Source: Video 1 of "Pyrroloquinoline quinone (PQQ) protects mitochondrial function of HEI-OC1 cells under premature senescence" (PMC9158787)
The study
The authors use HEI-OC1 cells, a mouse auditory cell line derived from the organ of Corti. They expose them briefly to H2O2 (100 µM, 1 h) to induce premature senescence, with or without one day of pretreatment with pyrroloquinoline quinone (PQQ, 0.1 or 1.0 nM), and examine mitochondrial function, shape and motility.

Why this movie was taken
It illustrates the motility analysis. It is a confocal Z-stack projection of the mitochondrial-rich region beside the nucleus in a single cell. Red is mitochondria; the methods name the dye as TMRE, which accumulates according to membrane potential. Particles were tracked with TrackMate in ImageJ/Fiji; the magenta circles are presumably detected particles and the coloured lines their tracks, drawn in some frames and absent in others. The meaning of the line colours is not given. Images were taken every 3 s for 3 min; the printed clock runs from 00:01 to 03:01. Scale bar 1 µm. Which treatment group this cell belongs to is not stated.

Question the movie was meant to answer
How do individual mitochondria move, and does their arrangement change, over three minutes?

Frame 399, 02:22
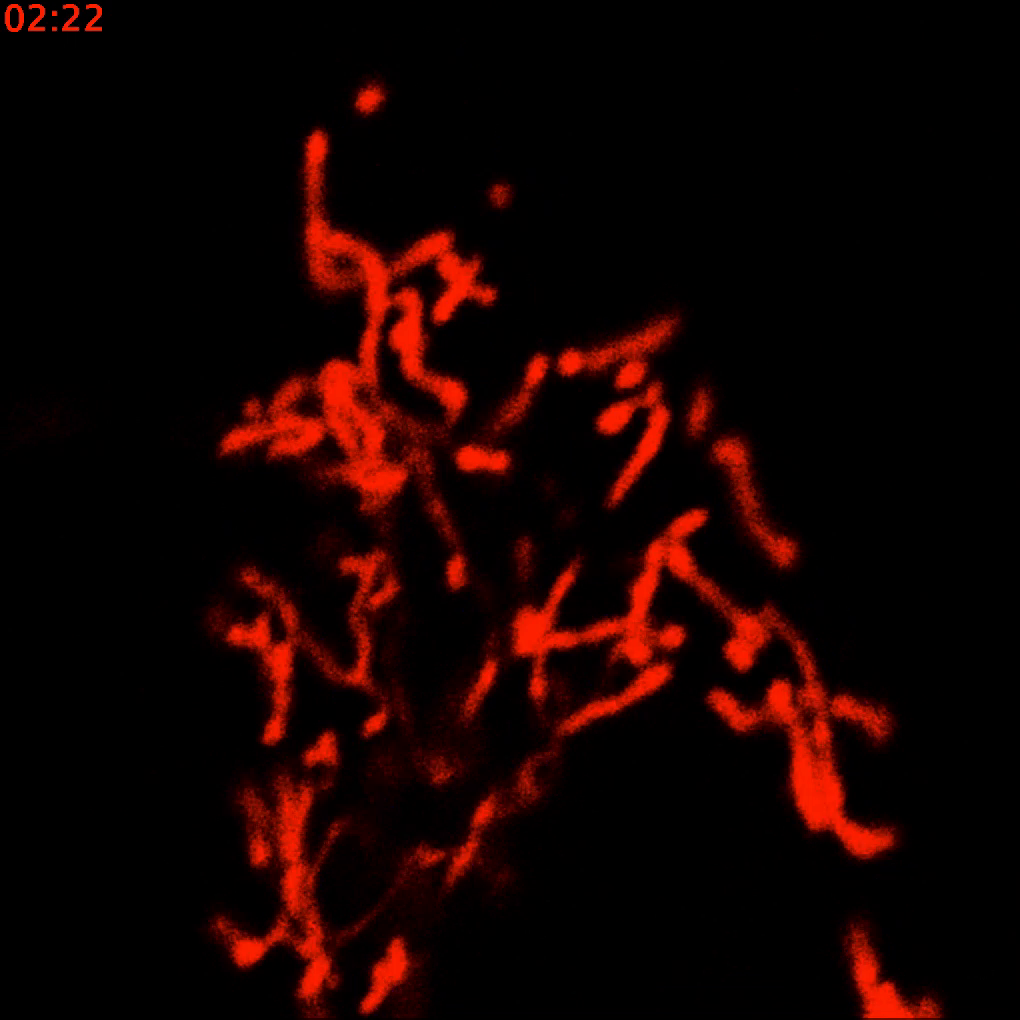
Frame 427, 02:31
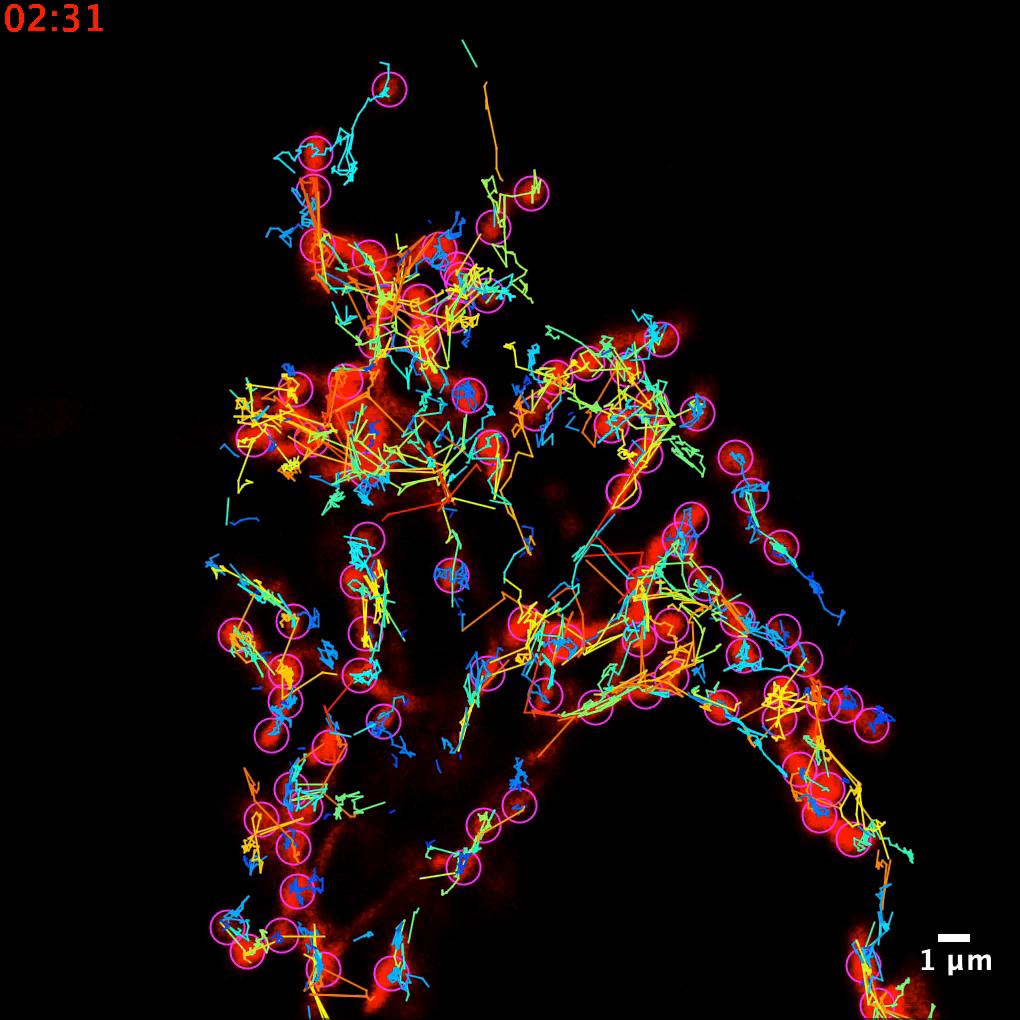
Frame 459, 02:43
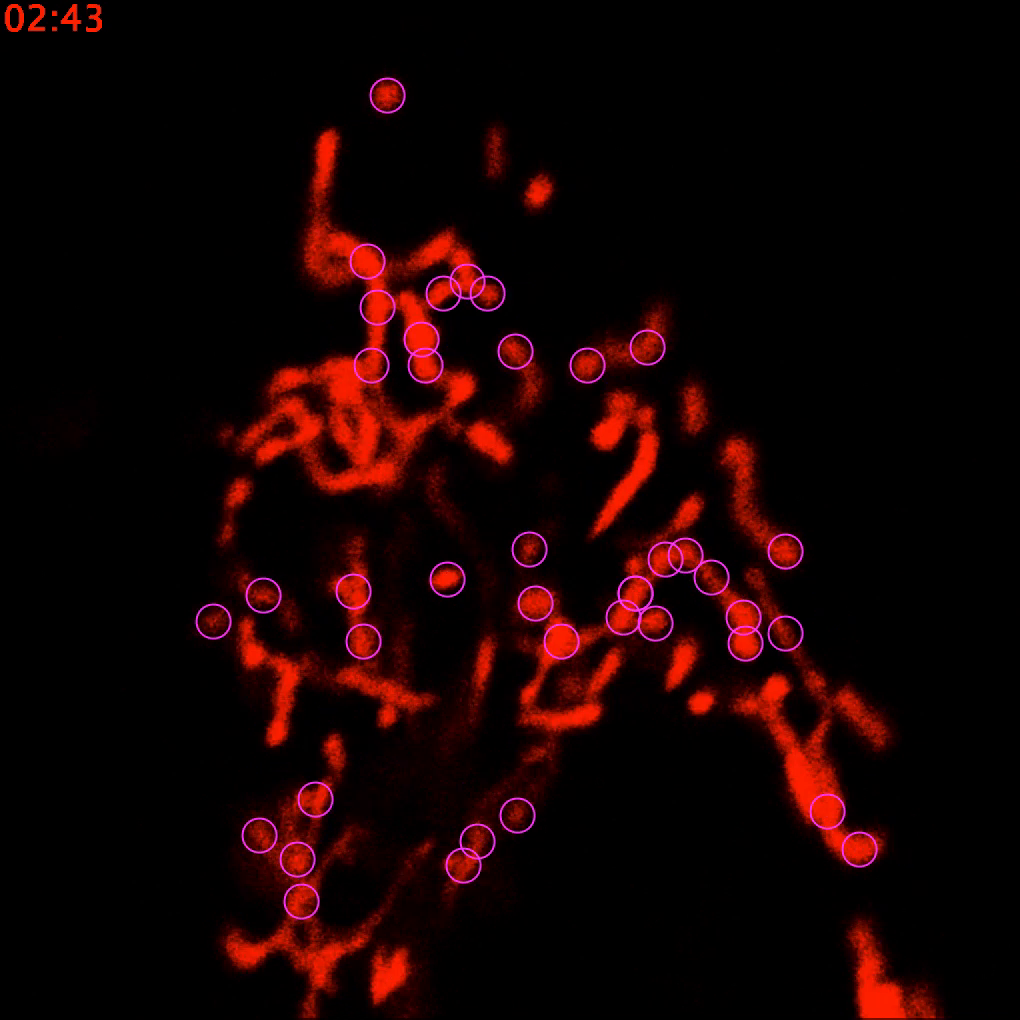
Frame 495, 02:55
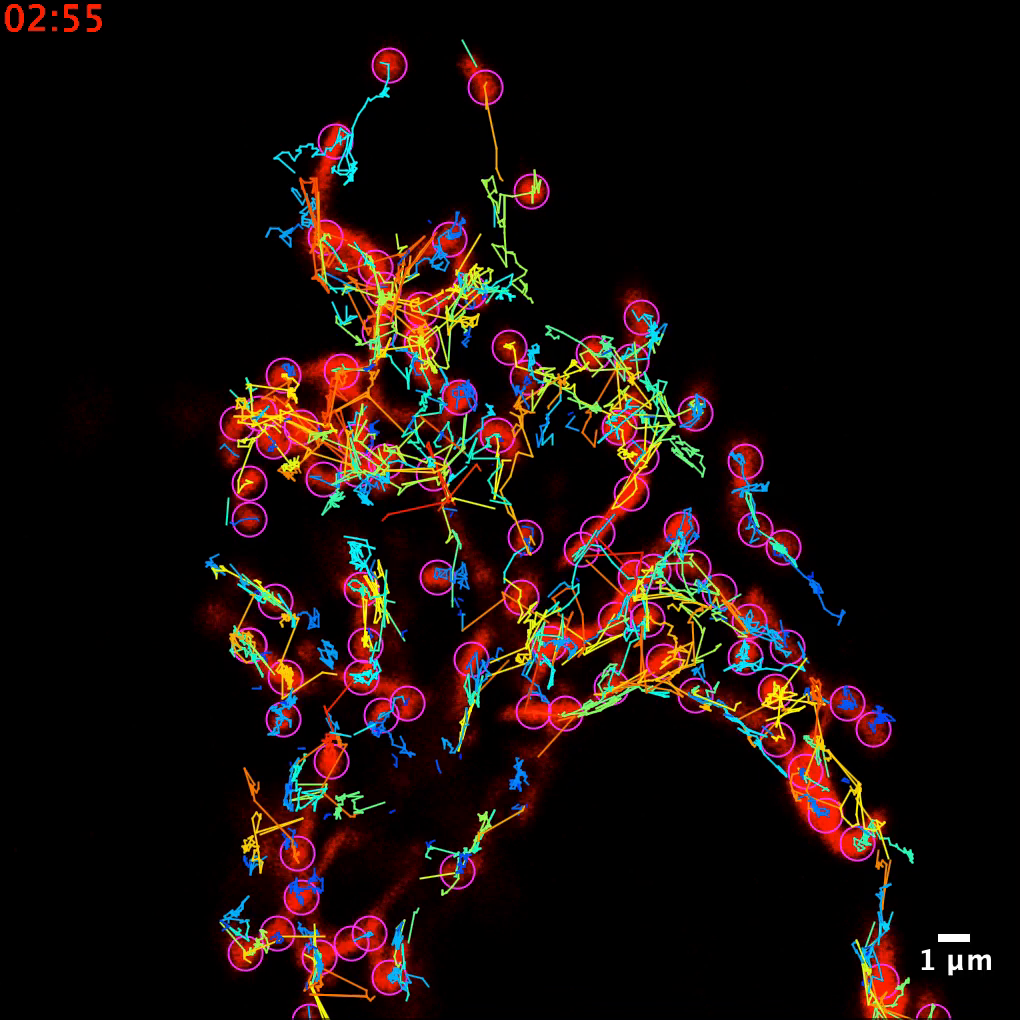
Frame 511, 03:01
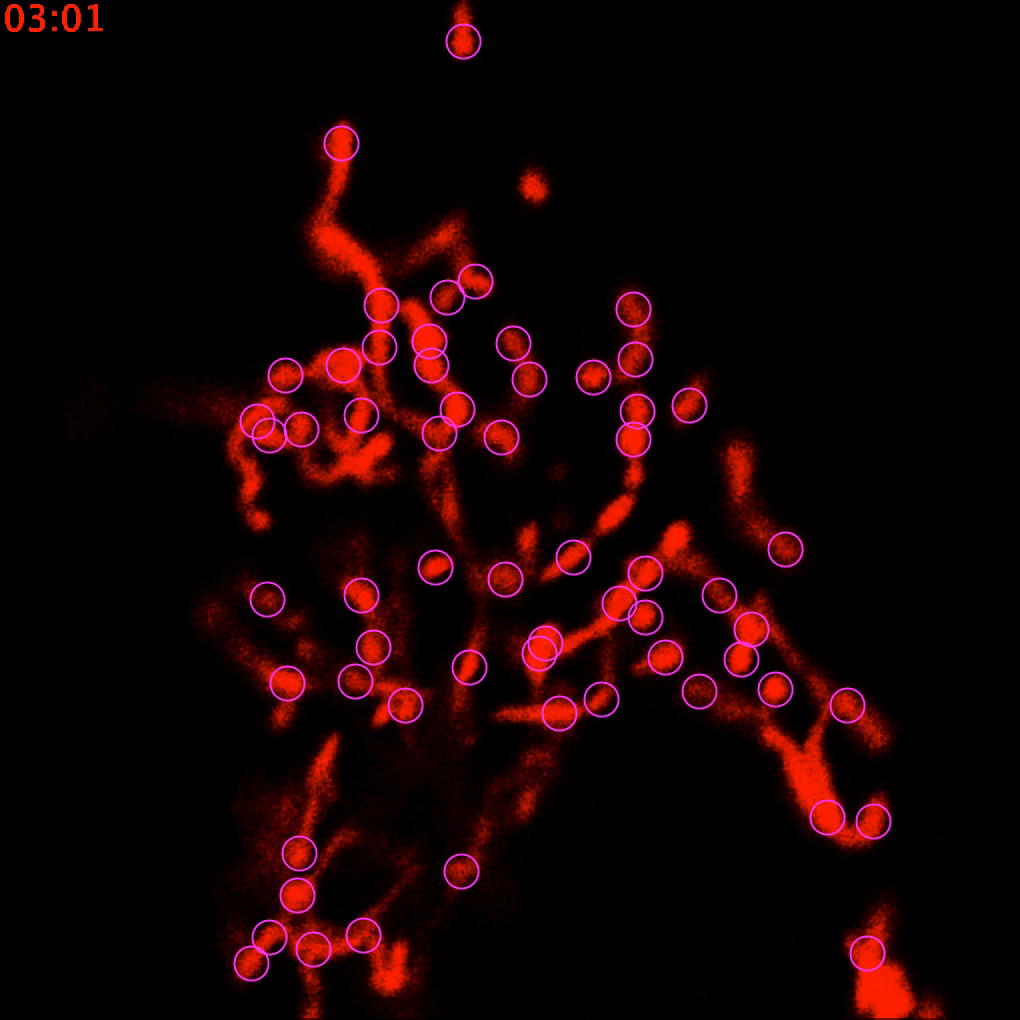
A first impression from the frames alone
A thin tail is drawn from a tubule, detaches, and runs outward along the course an earlier body took. Seen in frames: a bud on the forked tubule lengthens from 02:22 to 02:28, its base parts by 02:31, and the free rod then moves outward with pauses, including about 1.8 µm between 02:43 and 02:46, and reaches the field edge by 03:01. A small body that had touched the same tubule left on a similar course at 01:16-01:22 and 01:37-01:43. Known: pulling force can draw tails from mitochondria that then disconnect. Inference: one docking site may feed a single microtubule, so departure could depend on the site rather than on each mitochondrion. A rod sliding out from beneath the fork is not excluded.

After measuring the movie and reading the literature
Departing rod had probably lain alongside already
In one event in one cell, a rod-shaped mitochondrion that seems to grow out of a branched one and break free was probably a strand already lying against it; whether the two were joined cannot be told.

Two tests that would settle this cannot be run: a matrix-mixing label to show whether the departing rod was ever continuous with the fork, and a microtubule label to show what carried it. There is one event in one cell and no second movie.

The departure is real. A bud appears on the forked tubule at 02:22, a rod projects at 02:25-02:28, and a dark gap lies behind it at 02:31. The free rod creeps, jumps 1.95 µm between 02:43 and 02:46, pauses, and touches the field edge at 03:01. Drift is small.

The reading of a tail drawn from the fork is not supported, though not excluded. The free rod keeps its length, 1.7-2.1 µm, and is as wide as the fork's own arm. Before the bud, the opposite, lower arm is wide in 7 of 7 time points from 02:01 to 02:19; after departure it is narrow in 6 of 6, by hand-placed and medial-axis measurement alike. Two strands are resolved at 01:52 and 01:58. The bud at 02:22 is within 8 degrees of the arm's straight continuation. A control tubule holds its width in 11 of 12 readings. So material lying against the arm probably moved across the junction and out, about 0.75.

Several measurements go the other way. The arm was not double throughout: it is narrow at 01:28-01:43, and an earlier widening at 01:22-01:25 ended with no departure, so narrowing went with departure in 1 of 2 episodes. At 01:28-01:40 the second strand looks joined to the arm's lower end as a V, which favours a folded branch or fused partner over a separate organelle. The visible strands are shorter than the rod, the arm may have shortened, and the rod is dimmer than the fork. I therefore do not choose between a separate rod (0.35) and a joined strand that divided off (0.4); tail-drawing keeps about 0.15.

The docking-site idea is weaker. The earlier body shares the rod's corridor within 0.3 µm only in part, touched the fork 0.79 µm off its path, and never left the area. Of two bodies, one departed.

The source paper's Fig. 7 shows this movie's first frame and averaged motility; Figs 6 and 9, the Supplementary Data text and the Reporting Summary add no such event. Nearest in print is tail-autotomy fission (PMC10998583), with kiss-and-run pairs (PMC3359327) and rod transport (PMC6013701). Nothing is left as new. The caution stands: in a projection, a strand moving out from beside another can look like budding.

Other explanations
1. Tail drawn from the fork by force, then fission, about 0.15. For: bud continuous with the fork at 02:22, visible part longer at 02:25, rod dimmer than the fork, possible arm shortening. Against: no thin tubule, constant length once free, wide arm beforehand. Sub-second 3D imaging was not available.

2. Folded branch or transiently fused partner dividing off (about 0.4, inside the best reading). For: V joined at the lower end at 01:28-01:40, no resolved gap at 02:07-02:19. Against: two free lower tips with a gap at 01:58. This would be real fission, but not tail-drawing.

3. One docking site feeding one microtubule, about 0.04. For: shared corridor within 0.3 µm for part of the courses. Against: 2 bodies, only 1 of which departed; contact point 0.79 µm off the rod's path; the open apex makes sharing unsurprising. No microtubule label.

4. Drift, splice or focus artefact for the motion, about 0.02. Rod brightness swings (120, 78, 130) are probably depth.

5. Rod feeding the spot: the spot brightened at 02:22-02:34 but swung as much earlier (means 160, 105, 139, 86, 139, 76).

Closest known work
Nearest: PMC10998583 (passages opened), tail-autotomy fission: a thin tail protrudes and disconnects; 6-14% of natural fissions; few after nocodazole. Same: protrusion, then separation. Differs: here the rod is as wide as a tubule and the arm was widened beforehand.

PMC3359327 (passages opened): fusion followed by fission ('kiss and run') in HeLa and MEF. Same: mitochondria meet and separate within minutes. Differs: fusion untested here.

PMC7478960 (passages opened): KIF5B-driven thin tubules (80-350 nm) that extend and retract. Differs: an ordinary-width rod leaves whole. At confocal resolution the width comparison is limited.

PMC6013701 (passages opened): rod-like mitochondria move on labelled microtubules with pauses and runs; size kept in anterograde runs. Same: constant-length rod. Differs: microtubules seen there.

PMC5445612 (passages opened): same group's HEI-OC1 work, still images, side-to-side nodes.

PMC10184899 (abstract only): 4D network tracking, the kind of data needed.

Left as new: nothing beyond one more example.

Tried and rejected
- Continuous doubling of the arm from 01:22: my earlier wording, withdrawn; the arm reads narrow at 01:28-01:43.
- Thin-tail test by FWHM: rod as wide as a single arm.
- Shared exit course: partial overlap, one departure only.
- Content transfer to the spot: equal swings without contact.
- Spot pushed aside: 0.94 µm shift is the largest of its record, others reach 0.59; one event, not pursued.
- Bud brightness box in a check missed the bud (median 3) and was discarded; the axis profile in a check replaced it.
- Mass balance of arm and rod: not used, saturation and projection.
- Drift, bleaching, splicing: mean falls slowly 24.7 to 20.1; no jump explains the event.

